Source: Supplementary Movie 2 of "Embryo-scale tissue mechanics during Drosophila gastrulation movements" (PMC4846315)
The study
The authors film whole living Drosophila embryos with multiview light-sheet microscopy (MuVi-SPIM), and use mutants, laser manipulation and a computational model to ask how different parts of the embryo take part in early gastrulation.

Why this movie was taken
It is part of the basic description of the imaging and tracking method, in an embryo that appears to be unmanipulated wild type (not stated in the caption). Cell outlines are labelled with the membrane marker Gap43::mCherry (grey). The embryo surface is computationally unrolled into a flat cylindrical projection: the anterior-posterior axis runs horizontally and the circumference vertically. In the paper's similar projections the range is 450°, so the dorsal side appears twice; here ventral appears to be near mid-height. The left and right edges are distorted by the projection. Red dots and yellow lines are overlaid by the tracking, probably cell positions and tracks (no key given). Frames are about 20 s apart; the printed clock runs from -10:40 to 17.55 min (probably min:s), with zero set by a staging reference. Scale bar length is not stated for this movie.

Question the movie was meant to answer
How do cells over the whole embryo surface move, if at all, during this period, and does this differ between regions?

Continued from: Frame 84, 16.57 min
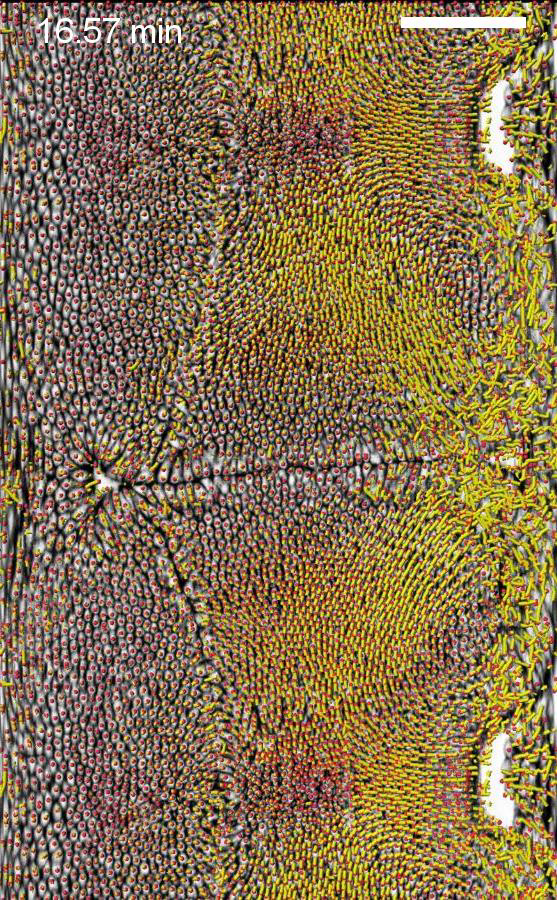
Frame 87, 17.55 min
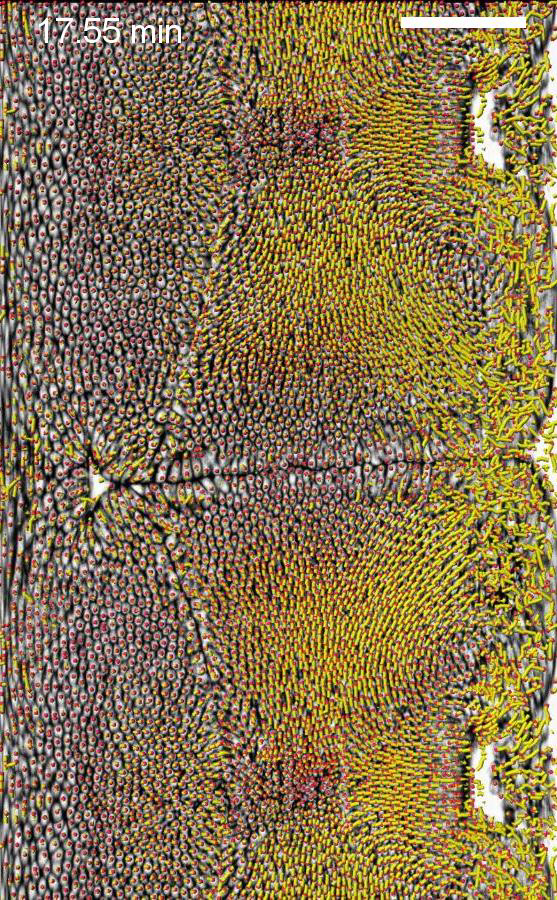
Germband extension continues at roughly the same pace to the end of the movie, and a little faster dorsally, where cells now stream toward the head at about 0.7 to 0.8 cell diameter per minute. The posterior opening of the ventral seam reaches the pole, so the seam now spans nearly the whole trunk, and posterior flank cells still turn backward beside it. The two slow centres, around which dorsal and ventral cells turn, creep a little further dorsally. The dorsal patch loses about a cell diameter at its posterior edge and keeps shortening along the axis as it widens around the circumference.

The front of the posterior cavity advances by about one cell diameter and its area shrinks by more than a quarter as tissue from the pole follows. Infolding of the probable posterior midgut is likely but unresolved.

At the seam's anterior end the opening keeps enlarging while nearby cells move slowly. This fits local infolding, perhaps anterior midgut; a late ventral pull seems less likely.

Over the movie, then, a nearly still sheet converges ventrally, then extends posteriorly. The head stays comparatively quiet beyond the cephalic furrow. Tracking shows this regional order, but not which tissue generates each force.

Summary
The early Drosophila embryo is one continuous epithelium around yolk, so tissue moving inward or along the axis in one region must be accommodated elsewhere. From -10.40 to about -2 min, cells almost keep their places while companion cross-sections show the sheet thickening; only a weak dorsal drift, from both ends toward the middle, appears after about -7 min. By 0.32 min, ventral cells converge on the midline, probably pulled by apical actomyosin in the mesoderm. By 3.25 min, cells are also drawn in lengthwise, and by 6.50 min the mesoderm begins to indent. The cephalic furrow appears from about 5 min. By 9.75 min the ventral furrow is sealing at mid-length, and to 11.05 min lateral ectoderm follows ventrally as a coherent sheet. From about 11.5 min a cavity opens dorsally at the posterior pole, probably as the posterior midgut primordium sinks in, and paired circulations form on the posterior flanks. Ventral flow then fades from front to back, and germband extension dominates to 17.55 min. The forces are inferred: neither myosin nor cell exchanges are resolved.

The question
Cells do move, and movement differs strongly by region and time. They are nearly still at -10.40 min. Ventral cells move first strongly (0.32 min), while mid-flank cells stay put until about 8 to 9 min and then stream ventrally in parallel at up to about 0.7 cell diameter per minute (11.05 min). At 14.62 and 17.55 min, posterior cells circulate: dorsal cells head anteriorly, flank cells ventrally, and ventral cells posteriorly. Most head cells stay comparatively slow, and a dorsal patch remains nearly still between opposing flows. The movie answers this clearly for surface motion over most of the embryo. It answers only partly at the poles, where projection distorts tracks, and for infolded cells, which leave the surface. It does not identify which tissue generates each force.

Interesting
First, a dorsal patch stays almost still where tissue streaming forward meets tissue creeping backward (11.05 to 17.55 min). It shortens along the axis by about 3% per minute while widening around the circumference at least as fast, and cell spacing does not tighten, so it probably absorbs strain by changing shape rather than by losing area. The opposing flows are clear; the cell-level response is less certain. Measure cell shape, area and height there, and repeat in torso-pathway mutants lacking posterior midgut invagination.

Second, trunk flow drops sharply at the cephalic furrow, which may buffer or decouple the head; other work proposes that this fold counteracts compressive stress at the head-trunk boundary (PMC12527948). The drop is clear; the causal role is uncertain, since head cells could simply be stiffer or less contractile. Compare flow in eve or buttonhead mutants, or after laser blocking of the fold.

Third, mesoderm internalization is uneven along the axis: convergence first focuses anteriorly (0.32 min), the furrow seals first near mid-length (9.75 min), and openings persist at both ends, the posterior one being carried to the pole. In other embryos the furrow is deepest in the mid-region and then propagates to both poles (PMC9187723). I am fairly confident of the order, but not its cause here. Image myosin and cross-sections along the axis, and laser-cut at matched positions to compare recoil.

